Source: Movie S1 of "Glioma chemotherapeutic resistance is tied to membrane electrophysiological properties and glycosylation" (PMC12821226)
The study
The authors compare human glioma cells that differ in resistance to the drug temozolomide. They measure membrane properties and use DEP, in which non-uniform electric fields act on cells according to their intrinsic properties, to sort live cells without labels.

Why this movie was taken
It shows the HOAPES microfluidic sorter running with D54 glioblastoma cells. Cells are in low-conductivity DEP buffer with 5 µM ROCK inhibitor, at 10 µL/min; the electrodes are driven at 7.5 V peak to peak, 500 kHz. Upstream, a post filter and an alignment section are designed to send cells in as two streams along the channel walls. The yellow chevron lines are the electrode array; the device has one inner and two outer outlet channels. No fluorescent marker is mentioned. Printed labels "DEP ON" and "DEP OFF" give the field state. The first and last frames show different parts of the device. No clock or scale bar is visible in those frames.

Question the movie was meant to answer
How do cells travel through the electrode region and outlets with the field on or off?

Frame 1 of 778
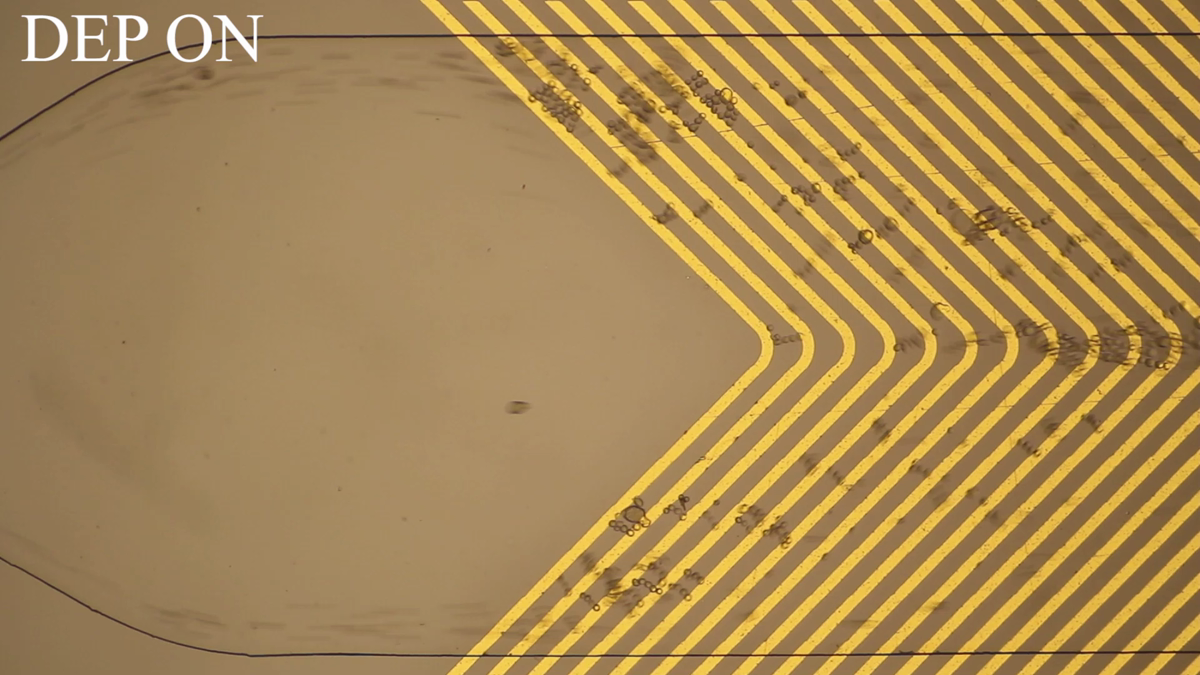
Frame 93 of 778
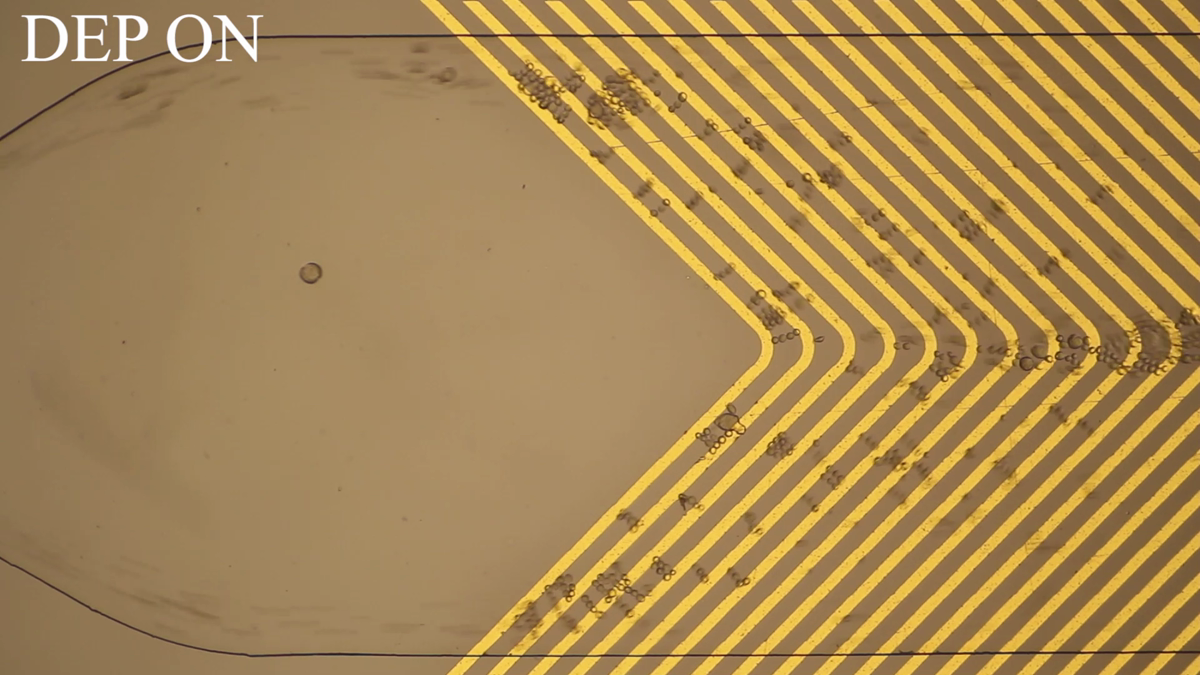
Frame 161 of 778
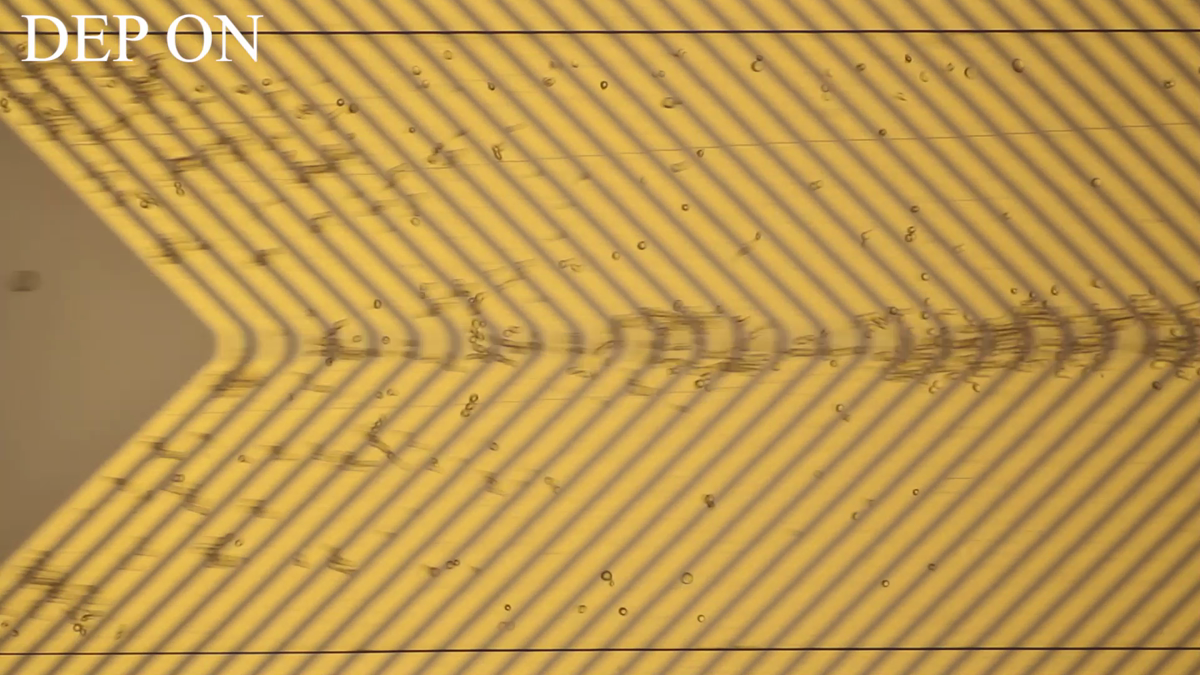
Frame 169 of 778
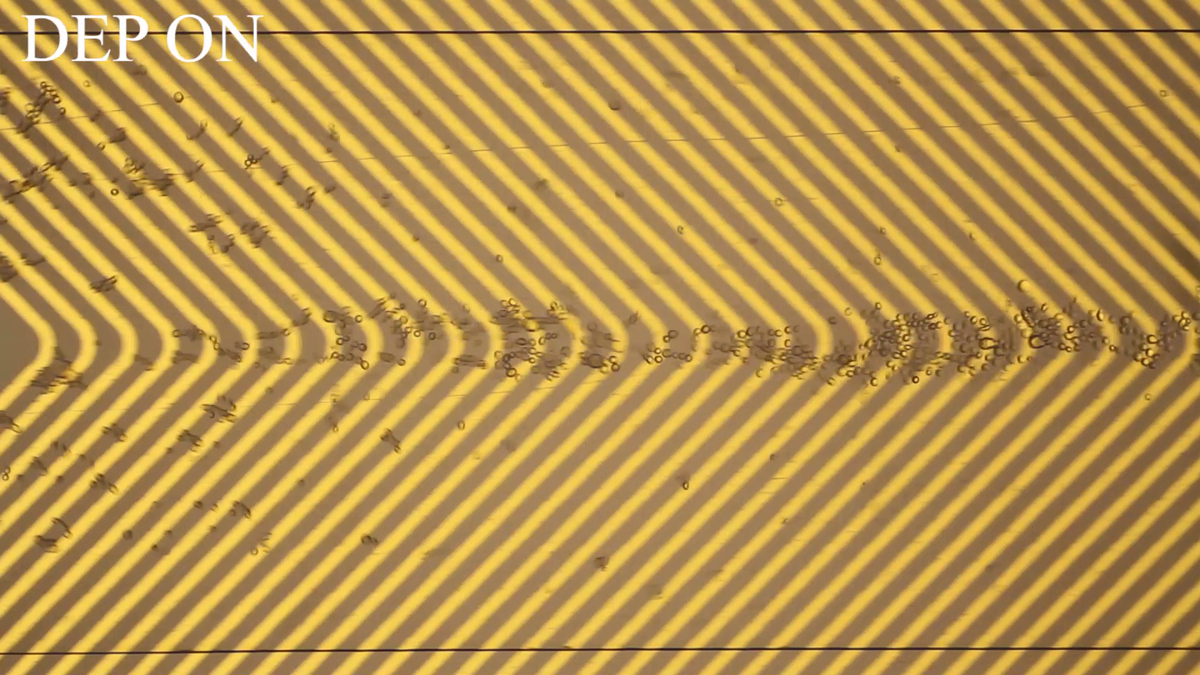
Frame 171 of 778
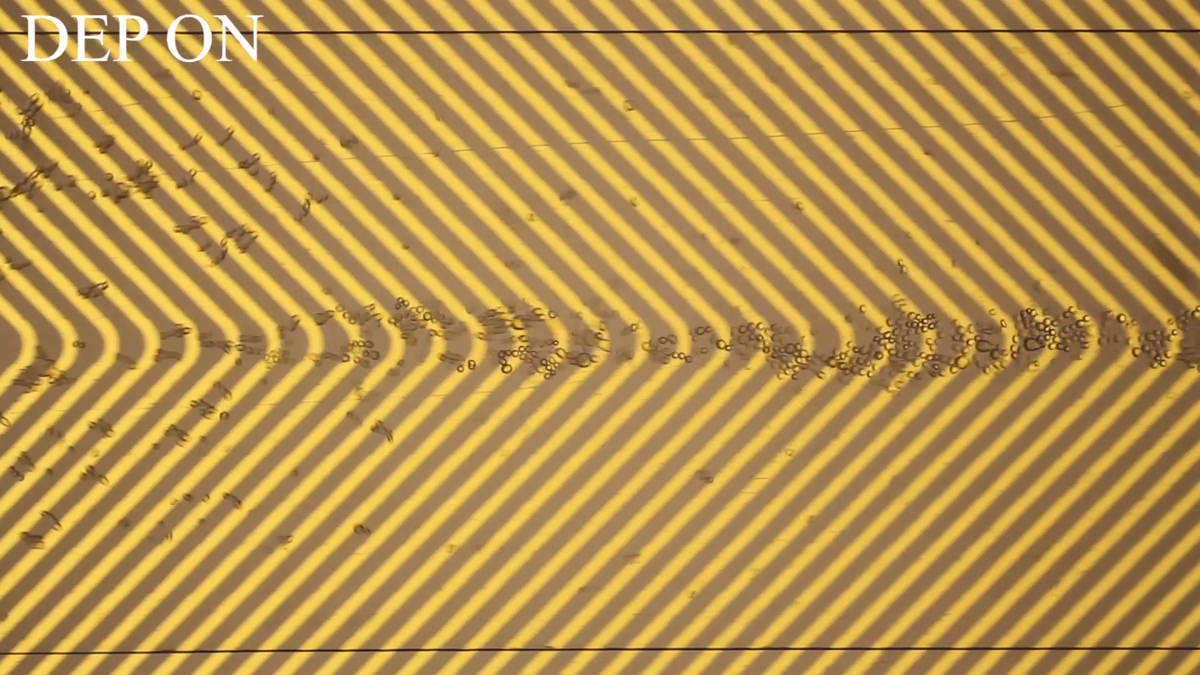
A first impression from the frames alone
Capture looks cooperative: clustered cells slow and slide inward while many isolated cells pass with little deflection. Cells on the first arms are mostly in clusters and short chains that creep inward. Most isolated cells over the downstream arms travel fast and turn little. Electrical differences between cells could explain this, but neighbours could also matter: induced dipoles attract, a cluster may shield its members from flow, and a held cell may pull passing cells down. If so, deflection depends on local density as well as on each cell's membrane, which would affect any label-free sorting of drug-resistant cells. The direction of cause is unknown, because slowed cells also have more chance to cluster.

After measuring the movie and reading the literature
Lone cells are steered too; crowding alters speed
In one movie of an electrical cell sorter, 12 of 35 tracked single cells slid along the electrodes at the same full angle as clumps without coming within a cell's width of another object while tracked, so contact at that moment is not needed for steering, although clumps can hold up cells behind them.

The decisive test, deflection against cell concentration, cannot be run on this movie. What follows is about steering with and without contact, in one view of one run.

The first reader saw clusters creeping inward along the first arms while isolated cells passed, and suspected cooperative capture. Both populations are real. Most tracked captured area is in chains and clusters bridging electrodes. A second population moves about four times faster and turns about 5 degrees, but is too streaked to call single or isolated. No field-off angle could be measured for comparison.

Grouping is not what separates them. Single cells are on the arms too: 49 single tracks followed the electrodes at 43-45 degrees, as fast as mid-sized groups. Of 35 longer single tracks, 12 never came within about a cell diameter of another object, and all 12 were fully steered. Two viewed sequences show singles on bare arms.

Some counts go the other way. Only 1 of 35 singles stayed two diameters clear. Of 42 single tracks that began during the view, 15 had no group within 16 pixels, but 27 did, many possibly having split from groups. Starts were no closer to groups than the same places at other times (p=0.096, with a floor in the distances). Contact before tracking cannot be excluded, and slow linking selects cells already captured. So contact is not needed at the time; a modest cooperative boost to capture remains untested.

Neighbours can matter after capture. One chain caught a slow cluster and fell from about 11 to 1-3 pixels per step. Singles close behind an object were slower, 6.5 against about 10, in 18 tracks; chains and groups showed no such drop, and size and speed were not significantly correlated. In Movie S2 chains and rafts recur; the one raft followed drifted off the midline but left through the inner outlet.

Why others pass is open. Figure 4a places both modelled cell types near the positive plateau at 500 kHz, which makes negative DEP less obvious; yet Figure 5 shows that unfocused D54 cells do have lower capacitance. Height in the channel is inference only.

The paper ascribes sorting to individual cell movement; Figures 4-6 and S5 show no chains or density data. Chaining of tumour cells under positive DEP, with effects on trapping, is published for static devices (PMC4094478). The original HOAPES paper kept its focused fraction as concentration rose (PMC6853802). Little is left as new.

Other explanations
(a) Cooperative capture as a major cause (neighbours needed, or held cells pull passing cells down): about 0.12. For: most captured material is grouped; 27 of 42 single onsets were near a group; dipoles attract (established). Against: 12 of 35 contact-free singles fully steered; onsets no closer to groups than chance at those places. Cooperation as a modest boost to capture remains untested.
(b) Electrical differences decide who passes, the paper's reading. Compatible with the best explanation. For: Fig 5a,b for D54 and Fig 6a,b for HOG-A. This movie cannot test it.
(c) Height or flow speed decides who passes. For: fast objects are four times faster and streaked. Inferred only; alone it would not explain the capacitance difference in Fig 5a.
(d) Big rafts are deflected less. One raft of one in Movie S2 drifted from y about 280 to 240, off the midline, but entered the inner outlet just inside the wall, so no mis-sorting was seen.
(e) Clumps arrived as clumps. Cells were strained at 35 um, which does not exclude small clumps; group assembly was not counted.

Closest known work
PMC4094478 (opened), nearest: MDA-MB-231 tumour cells in positive DEP form long chains, cell-cell dipole interactions dominate the distribution even at 10^5 cells/mL and play a 'crucial role' in trapping efficiency. Same: tumour cells, positive DEP, chains, density argument. Differs: static liquid, polynomial electrodes, no continuous sorting.
PMC6853802 (opened): the original HOAPES with mouse neural cells; purity (percentage focused to the inner channel) at 3 x 10^6 cells/mL matched lower concentrations, which argues against strong density dependence there; says the design avoids cell-cell interactions because cells are not trapped. Differs: other cells, 3.5 uL/min, calibrated at 6 Vpp.
PMC6187656 (search abstract only): pearl chains tumbling under DEP.
Left as new: only that grouping and one measured slow-down behind a cluster occur in this flow-through device with D54 cells.

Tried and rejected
Size-speed correlation on the arms: not significant (rho=-0.13, p=0.13). First isolation measure (inflated radii, neighbouring arms counted) gave 2 of 35 isolated singles; replaced by pixel gaps, which gave 12 of 35. DEP-OFF baseline: failed, one chain linked. Slowing behind neighbours for chains and groups: not seen. Onset clustering near groups: none beyond chance, p=0.096, but floor effect and crowding limit it. Raft mis-sorting: rejected, inner outlet.

